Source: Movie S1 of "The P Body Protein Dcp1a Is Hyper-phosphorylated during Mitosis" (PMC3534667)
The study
The authors use live-cell imaging, immunofluorescence and biochemistry in human cultured cells to study processing bodies (PBs), cytoplasmic mRNA-protein structures without a membrane that are linked to mRNA decay and storage, and their component protein Dcp1a, over the cell cycle.

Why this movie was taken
To follow PBs over many hours in living cells that go through division. The cells are human U2OS cells stably expressing GFP-Dcp1a, with no drug treatment mentioned. Left panel: GFP-Dcp1a (green), which marks PBs as bright cytoplasmic spots and also gives a diffuse signal from protein outside PBs. Right panel: the same field in DIC, showing cell shape; there is no separate DNA marker. Wide-field microscopy, 60x objective; 4 Z planes 3.33 µm apart, shown as a maximum projection. One image every 6 min; the caption says 14 hours, but the file has 125 frames (about 12.4 h at that interval). No clock or scale bar is visible in the frames checked.

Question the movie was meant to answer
How do the number and appearance of PBs compare before, during and after cell division, and how does any change relate in time to the stages of division?

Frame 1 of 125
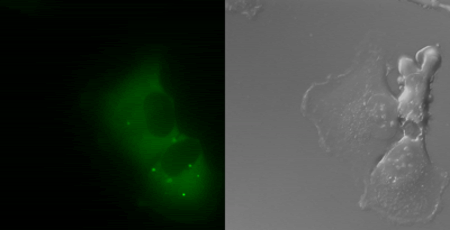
Both GFP-Dcp1a-expressing cells are in interphase and hold a small set of assembled PBs. Each is flat and spread in DIC, with an intact nucleus that shows as a dark oval because the nuclear envelope keeps most Dcp1a in the cytoplasm. The lower cell has about four or five PBs, several close to its nucleus. The upper cell has one faint PB in its cytoplasm, and another lies where the two cells meet and could belong to either. A third, thick and blebbing cell beside them has almost no GFP signal; it may be dying, so it is a poor guide to PB behaviour.

Dcp1a is a cofactor of the decapping enzyme Dcp2, which removes the mRNA 5′ cap and commits the transcript to decay. From other work, PBs form when Dcp1a, other decay factors and repressed mRNAs bind one another through many weak contacts. Without a membrane, they exchange components with the cytosol, and the diffuse GFP around the spots is that soluble pool, apparently a large share of the total.

Division will test this balance, as the cell rounds up, its nuclear envelope breaks down and mitotic kinases become active. PBs could persist and be shared between daughters, or dissolve and reform. With no DNA marker, cell shape and loss of the dark nucleus must stage mitosis.

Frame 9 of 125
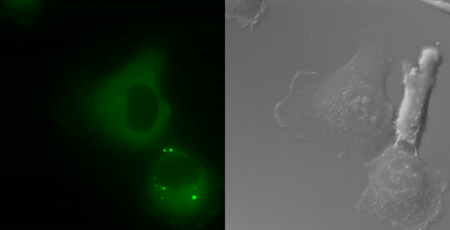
Both cells are still in interphase after about 48 minutes, with intact nuclei that exclude Dcp1a and visible nucleoli, so these changes show how PBs behave without division. As the upper cell crawls away behind its ruffling edge, the PB at the contact stays with the lower cell, which settles its ownership.

In the lower cell, two PBs come together and a single brighter one takes their place and persists. This suggests fusion, expected of liquid-like assemblies, although overlap in the projection or better focus could mimic it. Another PB travels along the nuclear edge until it sits beside the former contact PB, still separate. Several faint spots also appear, either small new PBs or ones entering focus.

The upper cell's only clear PB fades from view while its diffuse Dcp1a remains. It probably dissolved or left the widely spaced focal planes, so losing a PB need not signal mitosis.

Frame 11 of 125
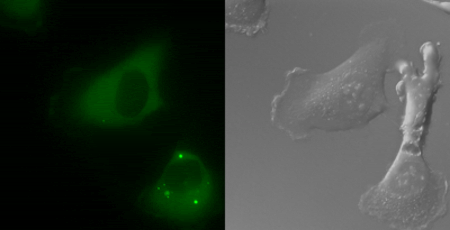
The lower cell's two neighbouring PBs at the nuclear edge now appear to have fused. They sat side by side as separate spots, and within 6 minutes a single larger, brighter PB replaces them and lasts into the next image, carrying roughly the Dcp1a signal of the two combined, although its centre is saturated. Exact overlap is still possible, but persistence as the cell changes shape favours a real merger, the second likely one here. Below the nucleus, several small PBs draw into a tight, uneven cluster without clearly merging. PB number can therefore fall in interphase without any PB dissolving.

The upper cell pulls in its rear and separates from the lower cell, probably by actomyosin contraction. Its diffuse Dcp1a brightens as it becomes more compact, which more likely reflects thicker cytoplasm than new protein. One faint PB is visible again on the same side of the nucleus, and at a similar distance from it, as the PB that faded earlier. It is probably that PB back in focus, though new assembly is possible. The lower cell tapers toward the blebbing cell, apparently under tension where they touch. Both nuclei still exclude Dcp1a, so neither cell has entered mitosis.

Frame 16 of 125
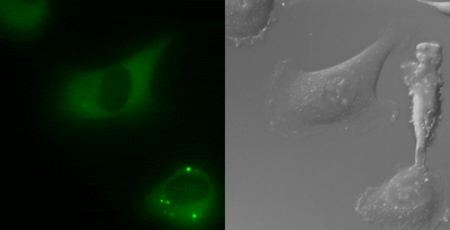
Both main cells remain in interphase, and their PBs are carried along as the cells change shape. The lower cell's two brightest PBs persist through all 30 minutes, and the larger one stays beside the nuclear edge as the nucleus shifts away from the blebbing cell. That supports the earlier fusion reading over chance overlap. The small PBs on the other side regroup into two main spots with fainter neighbours, and some may have merged, though their changing sharpness makes the count unreliable.

The upper cell's faint PB blurs, sharpens and blurs again, so its earlier disappearance now looks more like a focus loss than dissolution. Its mostly diffuse Dcp1a suggests that PB assembly differs between cells even without division.

The upper cell draws its rear into a narrow tail, then spreads a thin new lamella toward the blebbing cell, probably by actin polymerisation. The blebbing cell's attachment to the lower cell thins to a stalk, and the lower cell loses its taper, as expected if tension there is easing.

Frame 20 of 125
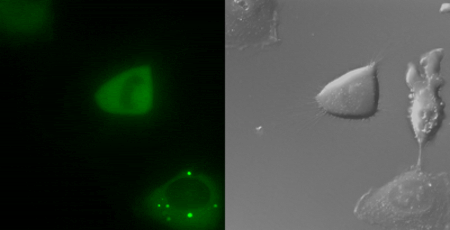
The upper cell has entered mitosis, and it does so abruptly. It stays spread for the first 12 minutes, then within the next 12 pulls in its lamella and tail, thickening into a compact body tethered by thin retraction fibres. Mitotic rounding generally combines adhesion loss, cortical actomyosin tension and osmotic pressure.

Its dark nuclear oval first becomes indented and paler, then leaves only a curved dark band, with cytoplasm-bright Dcp1a in its hollow. The nuclear envelope has probably broken down, leaving condensed chromosomes to exclude Dcp1a around a forming spindle, as in prometaphase.

This cell's one PB is already a blurred, barely visible spot before rounding and cannot be found once rounding starts. That fits dissolution at mitotic entry, but focus loss or the thicker, brighter cytoplasm could also hide it, so this cell alone is weak evidence. The interphase lower cell keeps its bright PBs and a small one beside its nucleus, so bleaching is not the cause. The upper cell's PB scarcity probably reflects variation between cells rather than late G2, because in the study's companion recording cells carry their largest PB numbers just before they round.

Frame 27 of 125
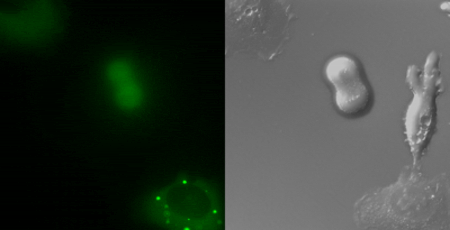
The upper cell completes rounding, holds that shape, then divides abruptly. It becomes nearly spherical within 12 minutes and stays so for about 24 more, presumably while its chromosomes attach to the spindle and align. Within the final 6-minute step it elongates and furrows between two similar lobes, so it has entered anaphase and begun cytokinesis. Generally, the anaphase-promoting complex destroys securin and cyclin B, freeing the chromatids and lowering Cdk1 activity, while RhoA drives an actomyosin ring between the spindle poles.

No PBs are visible in this cell throughout, and diffuse Dcp1a fills both lobes. This supports dissolution at mitotic entry, with daughters inheriting soluble protein and no visible PB reassembly as furrowing starts. The tall, blurred cell could still hide small PBs.

The interphase lower cell keeps several bright PBs. One prominent PB appears at its small cluster and persists, perhaps through fusion or growth, although refocusing is possible.

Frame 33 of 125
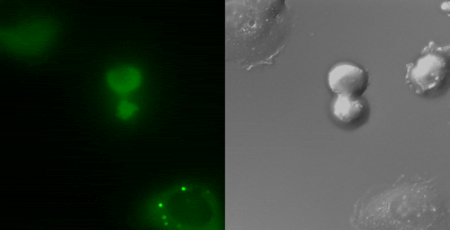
The mitotic cell completes furrow ingression within 6 minutes, giving two nearly spherical daughters that stay pressed together, pivot around their contact and remain rounded for about 30 minutes. A midbody bridge probably still joins them, but abscission cannot be seen. A dark band crosses the lower daughter's Dcp1a signal soon after furrowing, probably compact telophase chromatin excluding the protein, though reforming of the nuclear envelope is unproven.

In the last 6 minutes, the upper daughter broadens while the lower becomes smaller and irregular, with surface bumps. Uneven cortical contraction may be pushing cytoplasm through an open bridge, or the lower daughter may simply be contracting and changing height. Neither shows clear PBs, so visible reassembly lags cytokinesis, although blur could hide small ones.

The interphase cell keeps bright PBs; two beside each other at its edge become one, again suggesting fusion. The blebbing cell's tether stretches and is gone as that cell rounds up.

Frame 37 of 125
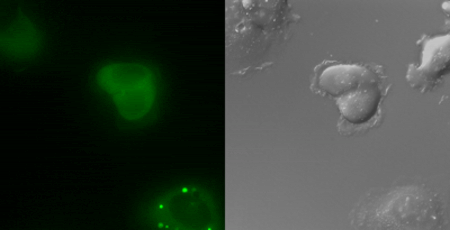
Both daughters are leaving mitotic rounding and re-entering interphase, yet neither shows a PB about an hour after furrowing began. The upper daughter pushes out a ruffled skirt of lamella within 6 minutes and keeps flattening. The lower stays tall for about 12 minutes, then within one step settles, broadens and spreads its own lamella. Falling Cdk1 activity probably lets adhesions and Rac-driven actin protrusion return.

A dark oval now interrupts the upper daughter's Dcp1a, and a fainter one the lower's, suggesting rebuilt nuclear envelopes that again exclude it. Because the daughters are now thinner and sharper, missing PBs are harder to blame on blur. PB reassembly therefore seems to lag nuclear reformation, perhaps awaiting Dcp1a dephosphorylation or enough repressed mRNA.

The lower daughter's recovery makes height and delayed settling a better explanation for its earlier small size than cytoplasmic flow. The interphase cell keeps bright PBs, and another appears beyond its nucleus. The blebbing cell also extends a flat protrusion, making death less likely.

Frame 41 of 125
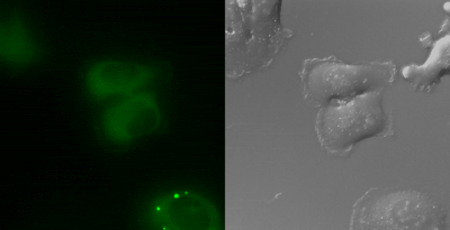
Both daughters keep re-establishing interphase architecture, but neither has clearly rebuilt a PB about 84 minutes after furrowing. The lower daughter's nucleus emerges within 6 minutes as a faint dark patch, then becomes a large, sharply bounded oval by the end. Sealed envelopes probably exclude Dcp1a again while nuclear import expands the nuclei, although cell flattening also makes the boundary clearer. That strengthens the earlier evidence that PB assembly lags nuclear reformation.

The daughters' diffuse Dcp1a dims steadily as they spread, reversing the brightening at rounding. Thinner cytoplasm explains this more simply than protein loss. Faint flecks near their boundary are too fleeting to call new PBs.

Ruffling lamellae draw the daughters apart and a cleft opens at one end of their contact, while the upper one reaches toward the blebbing cell. Any remaining bridge, or abscission, is unresolved.

The interphase cell keeps bright PBs. A small one is seen close to, then farther from, then again beside its large perinuclear PB without merging, so proximity alone does not ensure fusion.

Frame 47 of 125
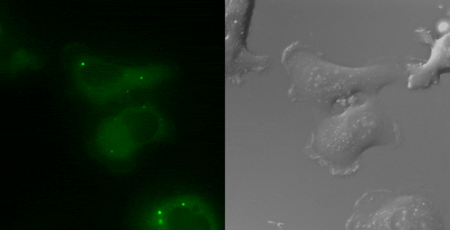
Both daughters are now reassembling PBs, roughly 100 to 120 minutes after furrowing began and well after their nuclei reappeared. Faint Dcp1a specks come first. In the upper daughter, two beside the nucleus give way within 6 minutes to one brighter PB, by fusion or growth. It keeps brightening, and a second PB builds up across the nucleus over the last 12 minutes, with a smaller one nearby. The lower daughter forms several dimmer PBs, so sisters rebuild at different rates.

This faint-to-bright sequence suggests nucleation followed by recruitment from soluble Dcp1a, rather than inheritance of intact PBs. Some flattening into focus may contribute. Returning repressed mRNA or reversal of mitotic phosphorylation could be the trigger, but neither is visible here.

The daughters still touch across thin cytoplasm, although gaps open and partly close between them. In the interphase cell, the large perinuclear PB moves beside another without merging.

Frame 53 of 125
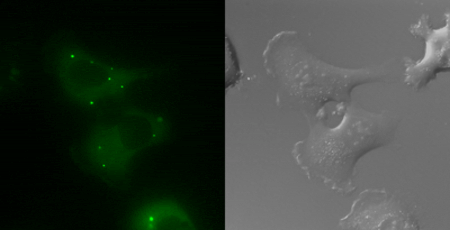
Both daughters move from first PB assembly to a stable set of PBs, about two and a half hours after furrowing began. The upper daughter gains several faint Dcp1a specks within 12 minutes and ends with about six PBs. The lower keeps about four, still dimmer, so the sisters' rates still differ. Part of this maturation looks like coalescence: in the upper daughter, two adjacent specks below the nucleus are replaced within 6 minutes by one brighter PB that persists, and a similar pairing may occur in the lower. Recruitment of soluble Dcp1a probably adds to growth, while the lower daughter's blurred PB shows that focus still affects apparent size.

In the interphase cell, a PB travels along the nuclear edge to the large pair, and three spots then become two, suggesting another fusion, although overlap is possible.

The daughters polarise, with the upper drawing out a thin tail opposite its broad lamella. The gap between them rounds into an opening, but they remain in contact beside it.

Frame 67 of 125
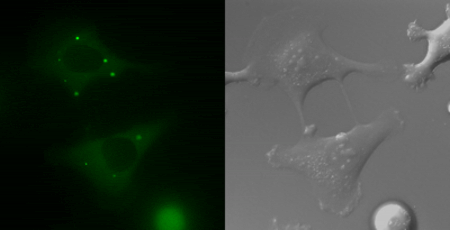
The neighbouring cell that had stayed in interphase now appears to enter mitosis, repeating the first cell's loss of PBs. About 12 minutes into this interval it is still spread, with a bright PB beside its dark nucleus. Six minutes later it is pulling in over retraction fibres, and only a blurred streak marks the PB region although the nuclear shadow is still visible; after another 6 even that is gone. It becomes a refractile sphere with only diffuse Dcp1a and stays round for nearly an hour without visible furrowing, perhaps still before anaphase. Losing such prominent PBs within 6 to 12 minutes, just as rounding begins, is stronger evidence for dissolution at mitotic entry than the first cell's single faint PB, although blur and the cell's position at the field edge limit certainty.

Four hours after furrowing began, the daughters keep their PBs. In each, a close pair near the nucleus gives way to one brighter PB, probably by fusion, so maturation favours fewer, larger bodies.

The daughters crawl apart, stretching their contact into two thin strands. Either could be the intercellular bridge or a retraction fibre, so abscission remains unproven.

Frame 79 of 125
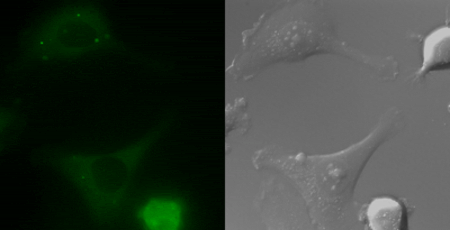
The second rounded cell probably divides at the field edge. After staying a large sphere until about 18 minutes into this interval, it narrows, and the next image shows a distinctly smaller rounded body whose underside is now visible, as expected when a furrow separates one daughter from a sister outside the field. That is roughly 85 minutes after rounding, against about 45 in the first cell. The sister and chromosomes are not seen, so simple shrinkage or movement is possible. The visible body then turns angular and ruffles. It holds diffuse Dcp1a until the end, when the first faint specks emerge, nearly an hour after the probable furrow.

The daughters of the first division have now physically separated while each keeps its own PBs. One strand between them lets go within 12 minutes and the other within 24, about 4.4 hours after furrowing began, so any remaining bridge has probably been cut, though this gives only a latest time for abscission. A knob where one strand ended stays on the lower daughter and could be a midbody remnant.

The upper daughter's five or so PBs persist; two beside the nucleus nearly touch, then separate, so contact need not mean fusion. The lower daughter's brightest PB moves along the nuclear edge, alternately blurring and sharpening, and only faint PBs remain, from focus loss or shrinkage.

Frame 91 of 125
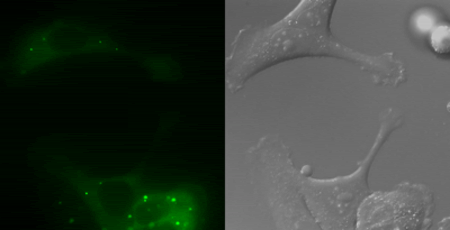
The cell that rounded up second is now rebuilding its PBs as it returns to interphase. Within 12 minutes it settles and shows several Dcp1a specks; over the next hour it spreads, a dark nucleus becomes clear, and some PBs grow bright. The sequence again suggests nucleation followed by recruitment from soluble Dcp1a, perhaps with fusion, although flattening also sharpens the spots.

Here PBs appear almost as soon as the cell flattens. Clear ones are present about an hour after its probable furrow, against roughly 100 minutes or more after the first cell's furrow, so the delay varies. Both cells regain PBs about two and a half hours after rounding, but that match includes a longer rounded phase in this cell. Its stronger Dcp1a signal may help assembly, and its sister remains unseen.

Both daughters keep PBs. The lower one's perinuclear PB sharpens again, favouring focus loss over shrinkage. A dim, flat cell now lies against the lower daughter, and a few PBs in its thin cytoplasm belong to it rather than to the daughter.

A cell with almost no GFP, probably the earlier blebbing one, stays spherical for about 40 minutes, then becomes two rounded bodies, suggesting division. If so, it was not dying, but it cannot report on PBs.

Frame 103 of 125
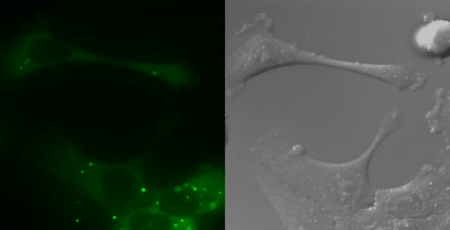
The recently rebuilt cell now keeps a stable set of PBs as it spreads against the lower daughter, leaving roughly ten around a flat nucleus that excludes Dcp1a. One bright PB and its small neighbour become one spot early on, perhaps by fusion. Others blur into haloes and sharpen again, so focus limits any count. A second dark nucleus emerges beside it at the field edge, ringed by Dcp1a and PBs. This may be the unseen sister, which would support division, but a binucleate cell or an arriving neighbour is possible.

The upper daughter abruptly loses its process pointing out of the field and stretches between two ends, probably as adhesions release and actomyosin contracts. Its nucleus then moves into the broader end, while three small PBs stay there and one travels into the opposite arm. PBs thus survive strong deformation, unlike mitotic entry, so rearranging the cytoplasm alone does not dissolve them.

The lower daughter also keeps several PBs; a bright one at its boundary with the neighbour has uncertain ownership.

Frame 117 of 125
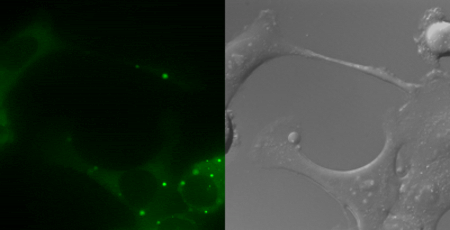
The cells stay in interphase, and their PBs persist through about 84 minutes of crawling and stretching. The upper daughter's nucleus and cell body move toward the field edge, drawing its opposite arm into a thin process. Diffuse Dcp1a dims in the arm, yet one PB there stays bright and a fainter one appears nearer the nucleus. Dimming mainly reflects thinner cytoplasm, so the soluble concentration around these PBs need not have fallen. The small perinuclear PBs fade or leave view, so their fate is unknown.

The dim, flat cell beside the lower daughter withdraws out of view within about the first 40 to 60 minutes, taking its own bright PB with it. Its departure exposes the lower daughter's edge, where a thin strand lifts away and the margin becomes smooth and concave, probably with some contraction by the daughter itself. A ruffling neighbour meanwhile advances on the other side and closes most of the gap to the daughter's process. The bright boundary PB keeps its place beside the lower daughter's nucleus and now lies on its side of the visible border, which favours that cell as owner. The recently rebuilt cell keeps several PBs around its intact nucleus, though haloes still prevent firm counts. Once rebuilt, PBs thus appear stable over hours of interphase.

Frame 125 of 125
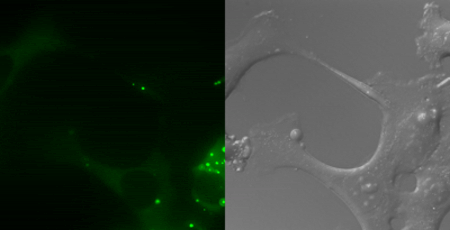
The cells end the movie in interphase, keeping their PBs while migration redistributes them over these last 48 minutes. The upper daughter's nucleus nears the field edge as its trailing arm retracts, probably by actomyosin contraction. The arm's bright PB is carried toward the cell body, closing more than half the distance to its fainter neighbour without merging.

The recently rebuilt cell pulls away from the lower daughter, and many of its PBs crowd into a bright wedge of cytoplasm beside its intact nucleus. This probably reflects contraction gathering existing PBs into thicker cytoplasm, although focus changes prevent ruling out new assembly or fusion. The lower daughter's bright PB follows its own nuclear edge as that neighbour leaves, which supports its assigned ownership.

Across the movie, the one fully visible division links gradual PB reassembly to early interphase, after nuclear reformation. The second rounded cell gives the clearer loss, because its bright PBs vanished as rounding began, and its PBs returned sooner after a probable furrow at the field edge. Its sister and the chromosomes were never clearly seen. Kinase control remains a plausible, untested cause.

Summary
PBs assemble from a soluble pool of Dcp1a, decay factors and probably repressed mRNA, and this pool outlasts the visible bodies. In interphase, PBs persist, travel with the cytoplasm and sometimes appear to merge. At about 1.8 h the upper cell rounded up, its nuclear outline broke down and its single PB, already blurred, could no longer be found, leaving diffuse Dcp1a. It furrowed at about 2.6 h. The daughters respread, and their nuclei excluded Dcp1a again by 3.6–4.0 h, yet clear PBs returned only at about 4.3–4.6 h, first as faint specks that brightened. The daughters' last visible connection was gone by about 7.0 h, and each kept PBs. The lower interphase cell kept bright PBs until it rounded at about 5.4–5.7 h and lost them within 6–12 minutes. It probably furrowed at the field edge at about 6.9 h and regained several PBs from about 7.9 h. At 12.4 h the cells were in interphase with PBs. Mitotic kinase activity is a plausible switch, but this movie does not test it. Phosphorylating Dcp1a at Ser315 and Ser319 through the ERK pathway did not disperse PBs in HeLa or 3T3-L1 cells (PMC3630112), so modifying those sites alone may not suffice.

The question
The movie answers this partly. Before division, PB number varied: one faint PB in the upper cell, about four or five in the lower (frame 1). None was visible from rounding through furrowing (frames 20–27) or in the respread daughters with visible nuclei (frame 41). Several dim PBs then brightened in early interphase (frames 43–53), so return follows nuclear reformation in this division. The second cell gives the stronger evidence for loss at mitotic entry: its PB was bright at frame 55, a streak at 56 and absent from 57, with clear PBs again by 80–81. Its probable furrow (frames 70–71) left the sister out of view. Wide focal spacing, thick rounded cells, no DNA marker and only one fully visible division limit counts and exact staging.

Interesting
1. The delay before PBs return varies. Clear PBs came about 100 minutes or more after furrowing in the first division, but about an hour after the second cell's probable furrow, and that cell showed them almost as it settled. Both took roughly 2.5 h from rounding only because the second stayed round longer. In the study's companion recording, spots return within 15–30 minutes of visible separation, and PB numbers peak just before mitosis. The lag after nuclear reformation is therefore not general. Dcp1a level, PB load before mitosis or the supply of repressed mRNA could set it. Confidence is moderate for the variation and low for any cause. Test: image a DNA marker and a Cdk1 activity reporter with PBs at fast intervals, and block spreading on non-adhesive substrates.

2. Neighbouring PBs sometimes become one brighter body, yet others nearly touch and separate. Surface properties or tethering may limit fusion. Confidence is moderate for merging, low for a barrier, since projection hides depth. Test: fast, fine-Z imaging, photoconverted PBs and microtubule depolymerisation.

3. PB load differs between cells: the second cell, with stronger diffuse Dcp1a, rebuilt many bright PBs, while the daughters had fewer and the sisters differed in pace. Dcp1a concentration may influence assembly. Confidence is low, because thickness affects brightness. Test: titrate expression and compare with endogenously tagged Dcp1a.

